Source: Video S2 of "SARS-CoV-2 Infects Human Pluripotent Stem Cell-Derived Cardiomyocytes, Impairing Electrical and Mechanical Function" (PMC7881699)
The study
The authors expose heart muscle cells made from human pluripotent stem cells to SARS-CoV-2 and study the virus in the cells, gene expression, electrical activity and contraction.

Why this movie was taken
It belongs to the contraction experiments on three-dimensional engineered heart tissues. These are fibrin-based tissues of WTC11c iPSC-derived cardiomyocytes mixed with HS27a stromal cells, suspended between one rigid and one flexible post. A magnet inside the flexible post lets a sensor under the dish record post movement. This tissue was given virus at 10 infectious particles per cell and filmed 144 h later. A single, unlabelled view that looks like transmitted light; no fluorescent marker is described. Whether the dark square is the magnet is not stated. 52 frames; frame interval and scale are not given.

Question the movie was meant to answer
Does the tissue move at this time, and if so how far, how often and how regularly?

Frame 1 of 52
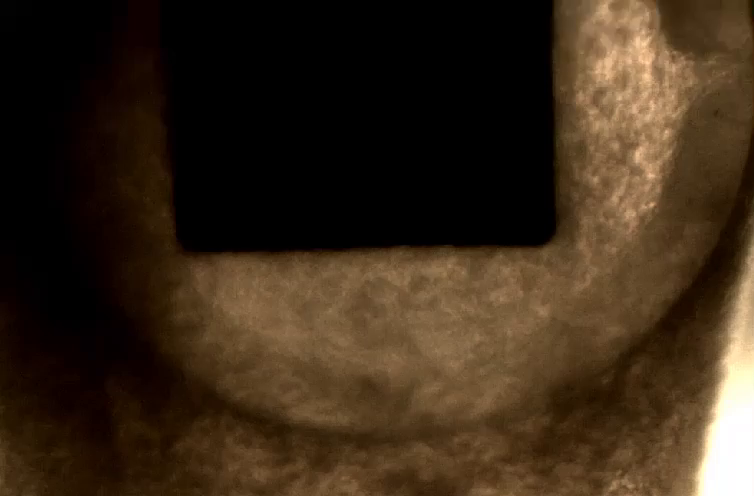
This is an engineered strip of human heart muscle, iPSC-derived cardiomyocytes and HS27a stromal cells in fibrin, wrapped around a post that it must bend to shorten. In such tissues, each action potential opens L-type calcium channels, calcium release from the sarcoplasmic reticulum lets myosin pull on actin, and gap junctions spread excitation so that the cells shorten together. The stromal cells compact the fibrin and help carry force to the flexible post, whose elastic recoil restretches the muscle.

The experiment asks whether this machinery still works 144 h after SARS-CoV-2 was added at 10 infectious particles per cell. Infection could weaken it by killing myocytes, disrupting sarcomeres or uncoupling cells; failed pacemaking or conduction could also silence it.

At this instant the tissue still holds together: dense, mottled material lies around the rounded end of what is probably the post, with no obvious tear in view. The opaque square block is plausibly the embedded magnet, which would make its edge a useful gauge of post bending. Transmitted light through a tissue this thick resolves neither sarcomeres nor dying cells, and intact shape does not prove living muscle. One frame cannot separate rest from contraction, so beating remains to be tested.

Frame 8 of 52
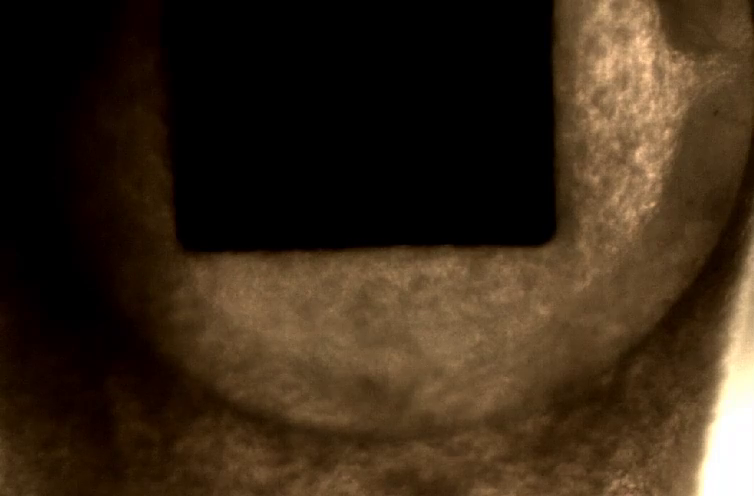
The muscle has not visibly bent its post over this interval. The block, if it is the embedded magnet, the post's rounded outline and the tissue beyond the rim wander together, by about a tenth of a percent of the block's width. The tissue between them neither shortens nor stretches, and the dark fold beside the free edge shows no movement of its own.

A contracting strip should move unequally. The flexible post is carried furthest, and tissue nearer the rigid post is carried less, because the muscle in between is shortening. Equal travel everywhere is what a slight shift of the dish or view would give, so I would not read it as cross-bridge force.

The strip may equally be between beats, with calcium low and passive tension balancing the post, since the frame interval is unknown. Stillness this brief does not show that the myocytes are dead or silent.

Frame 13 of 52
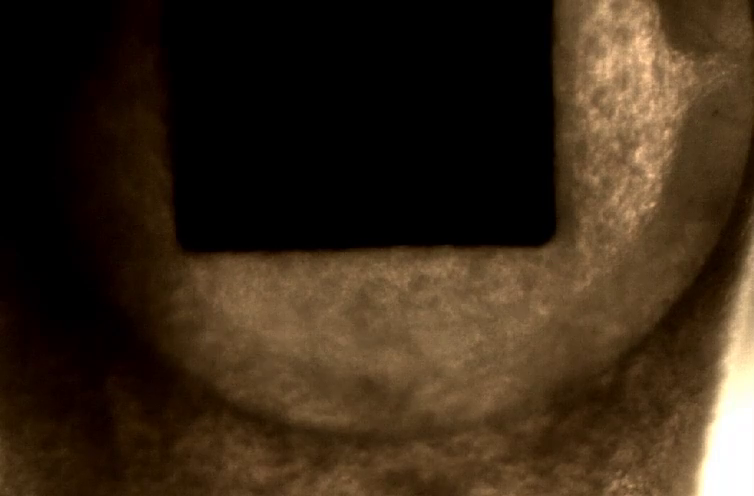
The muscle stays at rest through frame 11 and may then begin to pull. From frame 8 to frame 11 the post and the tissue beyond it settle together by about a tenth of a percent of the block's width, which fits drift. At frame 12 the block and the mottled texture beneath it step the other way, toward the tissue outside the rim, by about 0.15 percent of the block's width. The tissue just beyond the rim follows only about half as far, and frame 13 is nearly a repeat of the same image.

That unequal travel distinguishes this step from the earlier wander. A post being carried toward tissue that lags behind it means the material between them is shortening, as when calcium first rises and cross-bridges begin to take up load. The step is small enough that a focus change or uneven drift could still produce it. A larger move in the same direction would make it the foot of a twitch; a return would not.

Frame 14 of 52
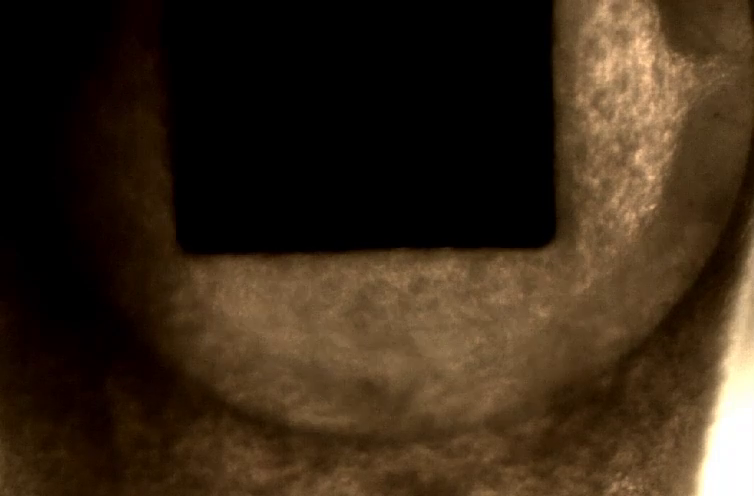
The muscle is pulling on its post. The block, the texture beneath it and the post rim all move toward the tissue outside the rounded rim, by about 0.6 percent of the block's width, several times the resting wander. The strip's free edge moves with them; it runs nearly parallel to the pull, so its outline hardly changes even as the tissue along it slides.

The tissue just beyond the middle of the rim moves less, about four-fifths as far as the block. A shift of the dish or camera would carry every region equally, so this is better explained by a strip shortening between its anchors. If so, enough myocytes are still excitable and coupled to cycle calcium and load the post together.

Unequal motion could also arise if layers at different depths follow a bending post by different amounts, which still requires the post to bend. Recoil would be expected if this is a twitch.

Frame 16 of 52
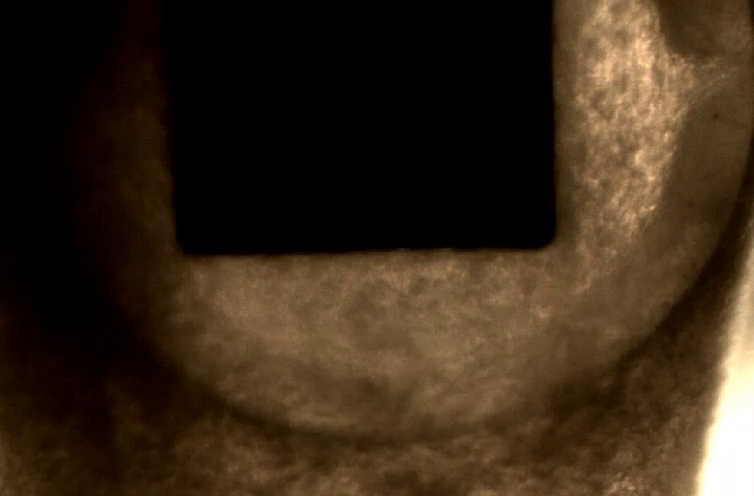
The muscle pulls its post further. Frame 15 nearly repeats the image at frame 14; by frame 16 the block has moved on by about 0.2 percent of its width, which brings the whole pull to roughly 0.9 percent. The post has not yet recoiled.

The tissue beyond the middle of the rim barely advances with this last step, so it has now travelled only about seven-tenths as far as the block. The gap between them has narrowed by a few thousandths of the block's width, which fits active shortening of the material in between rather than a rigid slide. In a living strip this is the phase when calcium is still high, cross-bridges are cycling in enough coupled myocytes, and each further bit of shortening meets more elastic resistance from the post. That load could account for the smaller step, although the image updates too coarsely to follow the slowing.

The pull is well clear of the resting wander, but it is small. A return would show relaxation.

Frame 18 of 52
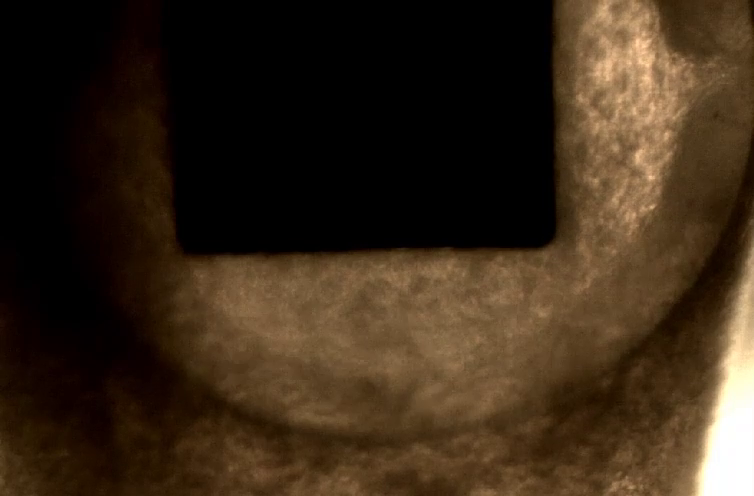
The muscle is letting go of its post, the relaxation that a twitch needs. Frame 17 repeats the position of greatest pull; by frame 18 the block, the texture beneath it and the tissue along the free edge have all moved back, away from the tissue outside the rim. The block returns by about a quarter of a percent of its width, which undoes about a quarter of the pull.

In such myocytes, SERCA and the sodium-calcium exchanger clear calcium, cross-bridges detach faster than they form, and the bent post springs back and restretches the strip. The frames show only the recoil, so calcium clearance is inferred. Reversal within a few frames argues against slow drift, and the unequal travel argues against a shaken dish. That favours some myocytes remaining excitable and coupled at this time.

The return is incomplete, and one excursion gives neither a rate nor a rhythm.

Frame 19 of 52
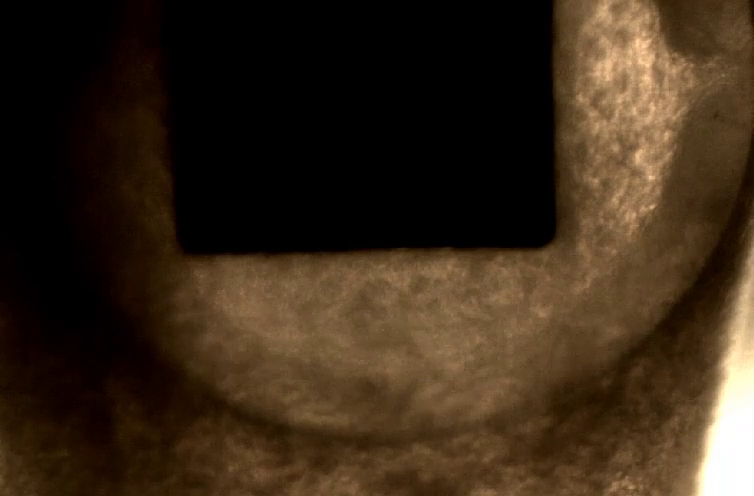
The muscle has probably not paused. Frame 19 is nearly the same image as frame 18: the block, the rim, the mottled texture and the free edge hold their places, as they also did across frames 14 to 15 and 16 to 17. The recording seems to show most images twice, so this stillness says little about what the strip does between them.

The post is still displaced by more than half of its full pull, so the muscle still carries tension and relaxation is under way rather than complete. In a normal twitch, force falls smoothly as calcium is cleared and cross-bridges detach. A further move in the release direction is what a continuing twitch would give.

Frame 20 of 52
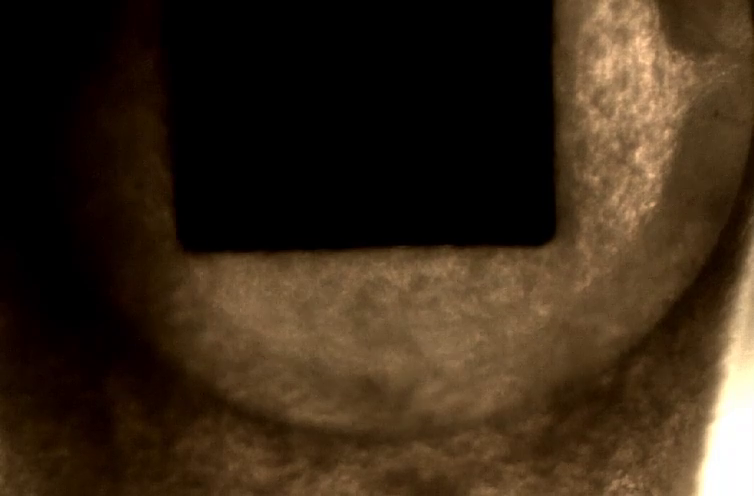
The muscle releases most of its remaining tension. Between frames 19 and 20 the block, the mottled texture beneath it, the post rim and the tissue along the free edge move together away from the tissue outside the rim; the block goes furthest, by about half a percent of its width. The tissue beyond the middle of the rim returns less, because it had been carried less, so the shortened region is being restretched.

This is the largest step of the release, as expected once calcium has fallen far enough for cross-bridges to detach quickly and the post's elastic energy to be given back to the strip. The pull spread over about four frames and the release has so far taken about the same, so the contraction occupies only a handful of frames. A return to the resting position is still needed to close the cycle, and a second one to call the tissue beating.

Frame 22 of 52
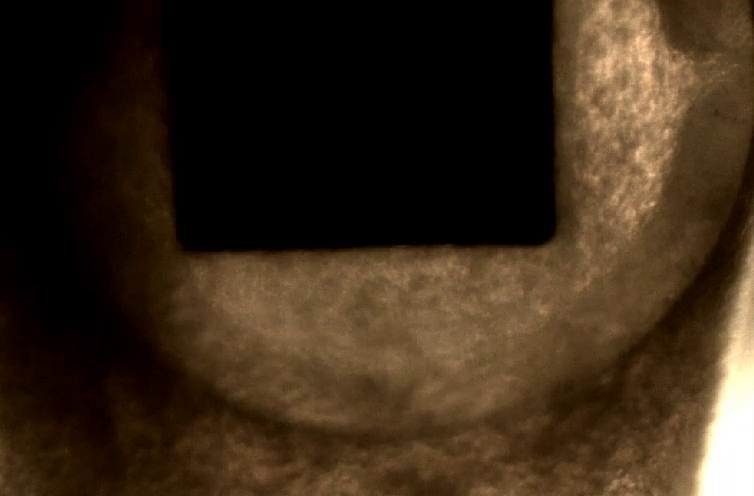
The muscle is finishing its release. Frame 21 repeats frame 20; by frame 22 the block and the mottled texture beneath it have moved a little further away from the tissue outside the rim, by about 0.15 percent of the block's width, a quarter of the step before. The block and the tissue beyond the rim are now back in their resting relation, so no shortening remains between them, and no new pull begins.

A shrinking step suits the tail of relaxation, when few cross-bridges remain attached and the post has little elastic tension left with which to restretch the muscle. Pull and release together have taken about ten frames, from the first step at frame 12 to this one. This is the shape of a single weak twitch. It still cannot show a rhythm, and the frame interval needed to turn those frames into a duration is not given.

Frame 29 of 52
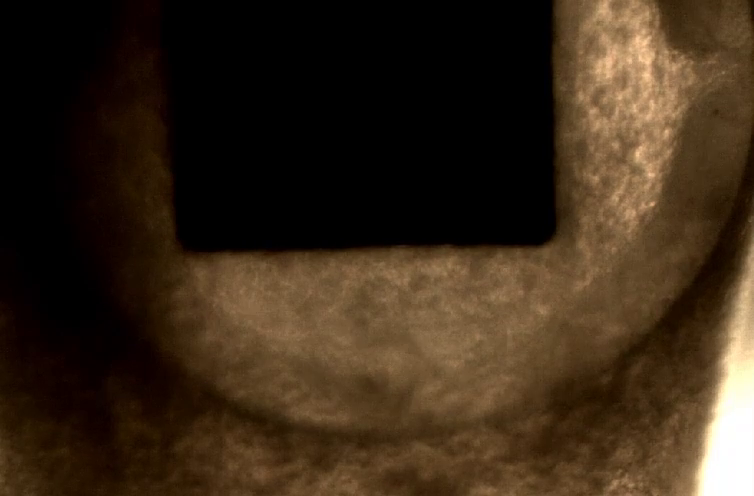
The muscle is now quiet. From frame 22 to frame 29 the block, the mottled texture beneath it, the rim and the tissue along the free edge wander together by no more than about a tenth of a percent of the block's width, and the distance between the block and the tissue beyond the rim does not change. So nothing in this stretch shortens, and the pull and release of frames 12 to 22 have a still period on both sides.

The myocytes are probably in a diastole-like interval: calcium is low, few cross-bridges are cycling, and passive tension in cells and matrix balances the post. The post does not ring after its recoil, as expected where tissue and medium damp it.

No second pull has begun, so the tissue may be between beats or may have stopped. One small twitch gives neither a rate nor a measure of regularity.

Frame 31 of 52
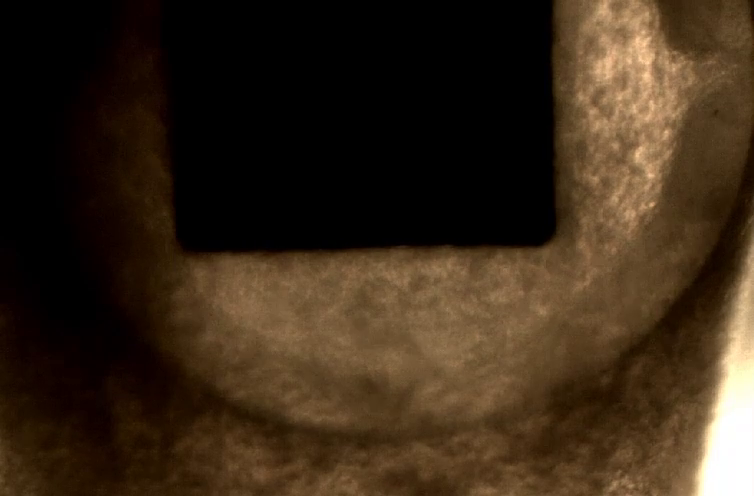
The muscle appears to be starting a second pull on its post. It stays essentially still through frame 30. By frame 31 the block and the mottled texture beneath it have edged toward the tissue outside the rim by about 0.15 percent of the block's width, the same direction and size as the first step at frame 12. The tissue beyond the middle of the rim lags only slightly, so shortening is barely detectable yet.

If this is the foot of a twitch, the myocytes have fired again after a diastole-like pause, and calcium is recruiting the first cross-bridges in enough coupled cells to load the post. First steps at frames 12 and 31 are about 19 frames apart, with an uncertainty of a frame or two because images are mostly shown twice. Drift alone could make a step this small; a larger move with the tissue beyond the rim left behind would support a beat.

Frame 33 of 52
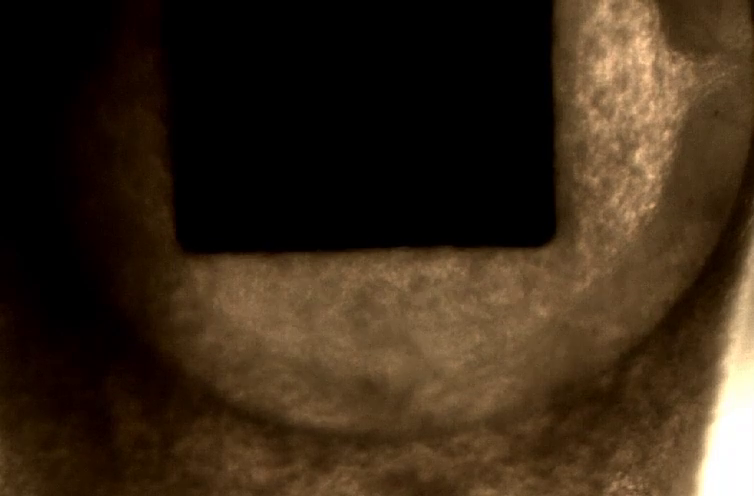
The muscle is adding to its second pull. Frame 32 repeats frame 31; by frame 33 the block has moved about a quarter of a percent of its width further toward the tissue outside the rim. The texture beneath it and the tissue along the free edge go with it, while the tissue beyond the middle of the rim lags behind. That lag is the sign of shortening that the first twitch also showed.

A shared trigger has probably raised calcium again in coupled myocytes, and their cross-bridges are developing force faster than they detach. The pull is so far less than half as large as the first one became, and it has built more gradually: by two frames after its first step, the first twitch had already made its main jump. Images land at different moments of the motion, so that difference need not mean a slower contraction. A repeat in the same direction makes a chance nudge unlikely. Recoil would complete a second cycle.

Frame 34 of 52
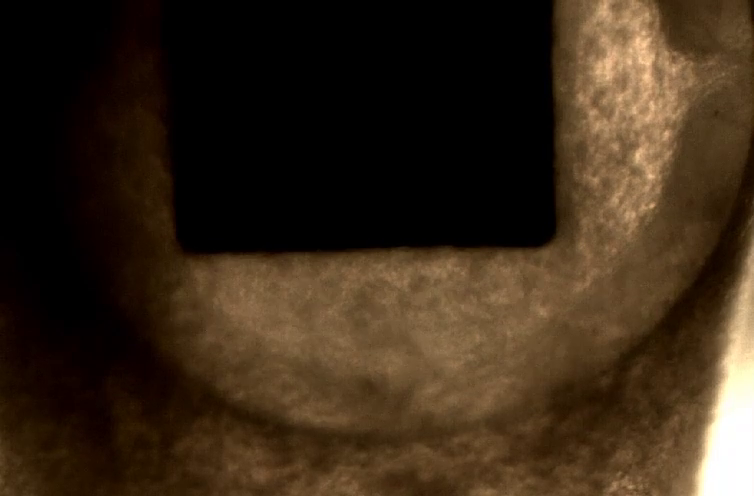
The muscle shows no new movement here. Frame 34 is nearly the same image as frame 33: the block, the mottled texture, the rim and the free edge all keep their positions, with the post still displaced toward the tissue outside the rim. Repeated images have separated most steps, so this is not evidence of a plateau in force.

The post has moved less than half as far as it did in the first pull, so the strip is more likely still shortening than at its peak. If so, calcium is still rising or high in the coupled myocytes and cross-bridges are still adding force against the post. A weaker second contraction that has already peaked would look the same in this one image, so the next change of position matters.

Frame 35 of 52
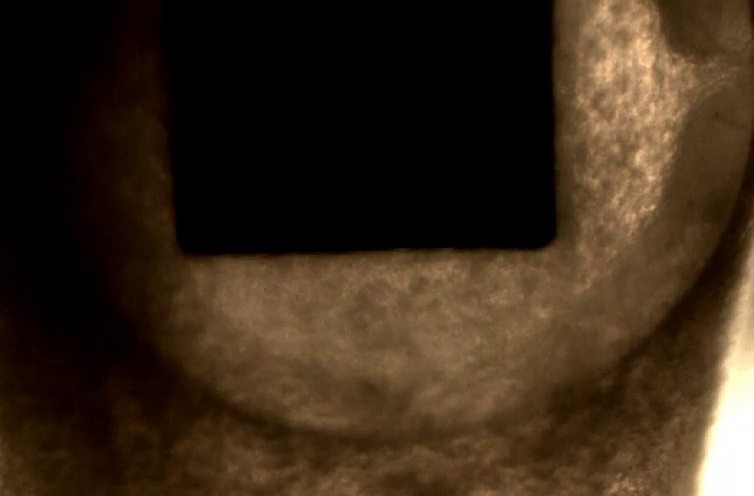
The muscle makes the main part of its second pull. Between frames 34 and 35 the block, the mottled texture beneath it, the post rim and the tissue along the free edge all shift toward the tissue outside the rim; the block travels furthest, by about half a percent of its width. The tissue beyond the middle of the rim is left further behind, so the material between them shortens more.

Calcium is probably near its height in the coupled myocytes, with cross-bridges still adding force against the bending post. The corresponding jump of the first pull came at frame 14, so the two are about 21 frames apart, slightly more than the 19 between their first small steps. Images are mostly shown twice, so a difference of a frame or two is within what the sampling can produce. The pull has now nearly matched the first in size, and recoil is what remains to be seen.

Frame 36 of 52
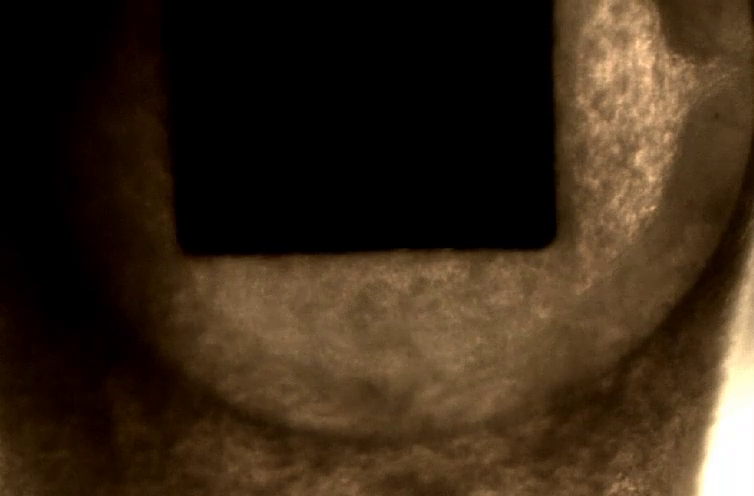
The muscle takes its second pull a little further. Between frames 35 and 36 the block advances by about a tenth of a percent of its width, while the tissue beyond the middle of the rim hardly moves. So the last increment goes almost wholly into shortening the material between them. The post is now displaced by about one percent of the block's width, much the same as in the first pull, and the tissue beyond the rim has again travelled only about three-quarters as far.

The reach of the first pull came at frame 16, about 20 frames earlier. A second contraction of the same size, direction and internal pattern suggests that similar numbers of coupled myocytes are recruited each time, with force limited by how many still work and by the post's stiffness. The steps are becoming smaller, as they should when post recoil approaches the force of the cycling cross-bridges. No release has begun.

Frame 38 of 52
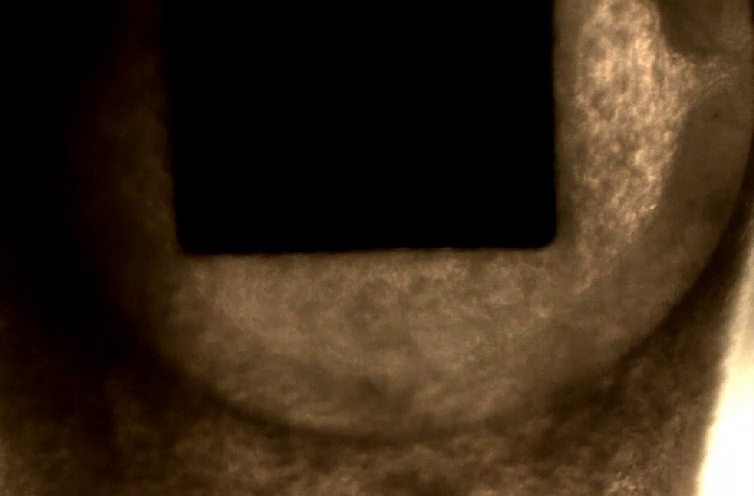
The muscle is releasing its post, which gives the second pull its recoil. Frame 37 repeats the position of frame 36. By frame 38 the block, the mottled texture beneath it, the rim and the tissue along the free edge have moved back, away from the tissue outside the rim; the block returns by about a quarter of a percent of its width, as it did at frame 18.

Two pulls in one direction, each followed by release and each with the same unequal travel across the tissue, make weak beating much the better reading. Calcium is probably falling in coupled myocytes, letting cross-bridges detach so that post elasticity restretches the strip.

In both cycles the release appears two frames after the furthest pull, and the two releases are 20 frames apart. Only the small early part of the second pull looked longer. The return is not yet complete, and one interval cannot test regularity.

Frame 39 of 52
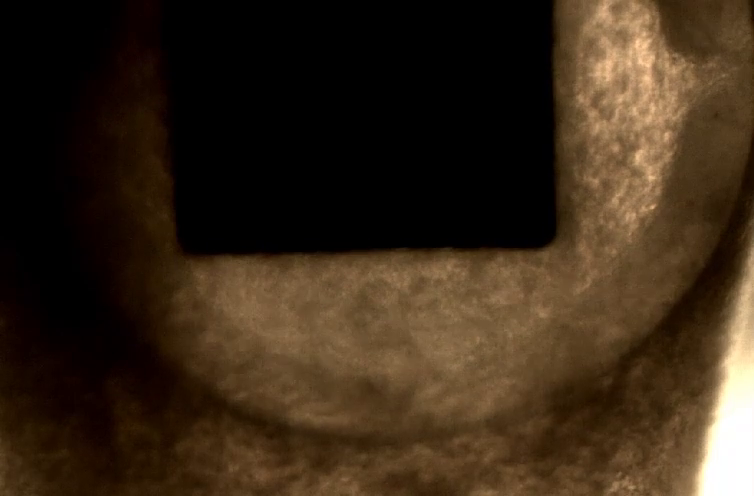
The muscle shows no new movement between these two frames. Frame 39 is nearly the same image as frame 38, as frame 19 was of frame 18, so the stillness does not mean that relaxation has paused.

The block is still displaced by about three-quarters of its full pull, and the tissue beyond the rim still lies closer to it than at rest. The strip therefore still carries active tension. Calcium is probably falling and cross-bridges detaching in the coupled myocytes meanwhile. Further return, then a quiet stretch, would complete the second cycle.

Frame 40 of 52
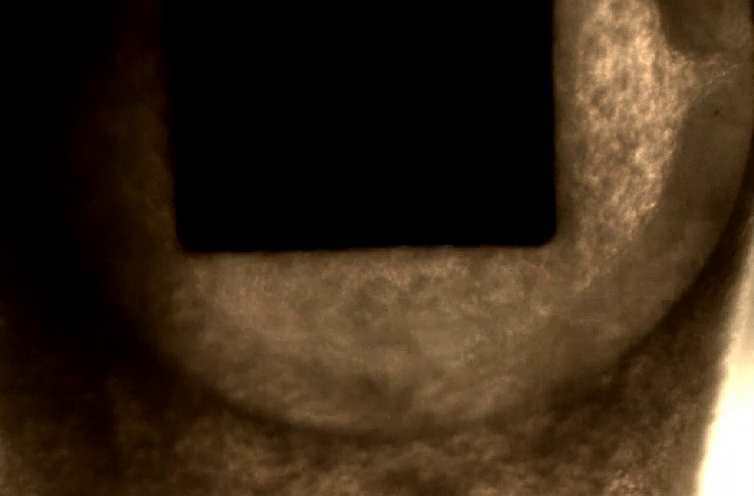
The muscle releases most of its remaining tension, continuing the recoil that began at frame 38. The block, the mottled texture beneath it, the rim and the tissue along the free edge shift together away from the tissue outside the rim. The block goes furthest, by a little more than half a percent of its width, and the tissue beyond the middle of the rim less, so the shortened region is restretched.

This repeats the large step at frame 20 in size and in timing, 20 frames later. Similar release in the two cycles suggests that calcium clearance and cross-bridge detachment run at much the same pace each time, at least as coarsely as these images can show. It strengthens weak beating over chance movement. A disturbance of the dish would also have to recur at this spacing and deform the tissue in the same way each time. A settling tail and a quiet stretch should follow.

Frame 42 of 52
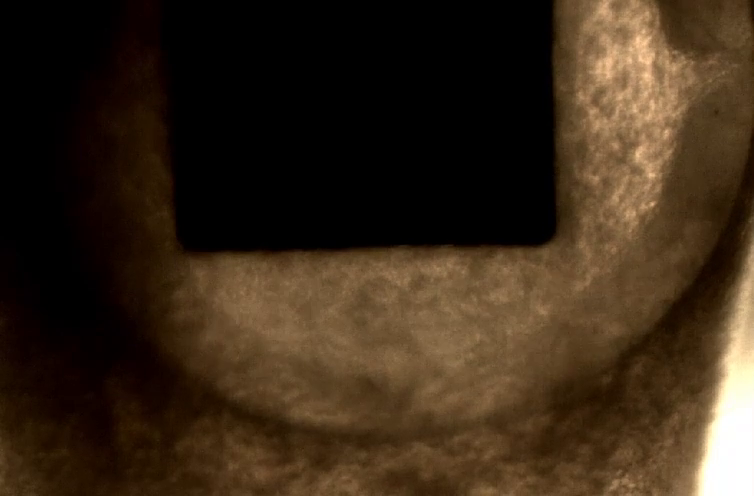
The muscle is at the end of its second release, with little tension left for the post to recoil against. Frame 41 repeats frame 40. By frame 42 the block has moved a little further away from the tissue outside the rim, by about 0.15 percent of its width, and has regained its resting relation to the tissue beyond the rim. No appreciable shortening remains between them.

This matches the small closing step at frame 22, again 20 frames earlier. Calcium is probably close to its resting level in the coupled myocytes and few force-bearing cross-bridges remain. The whole second cycle, from its first small step at frame 31, has taken about eleven frames against about ten for the first. A still stretch would confirm rest; a third pull would be needed to begin judging regularity.

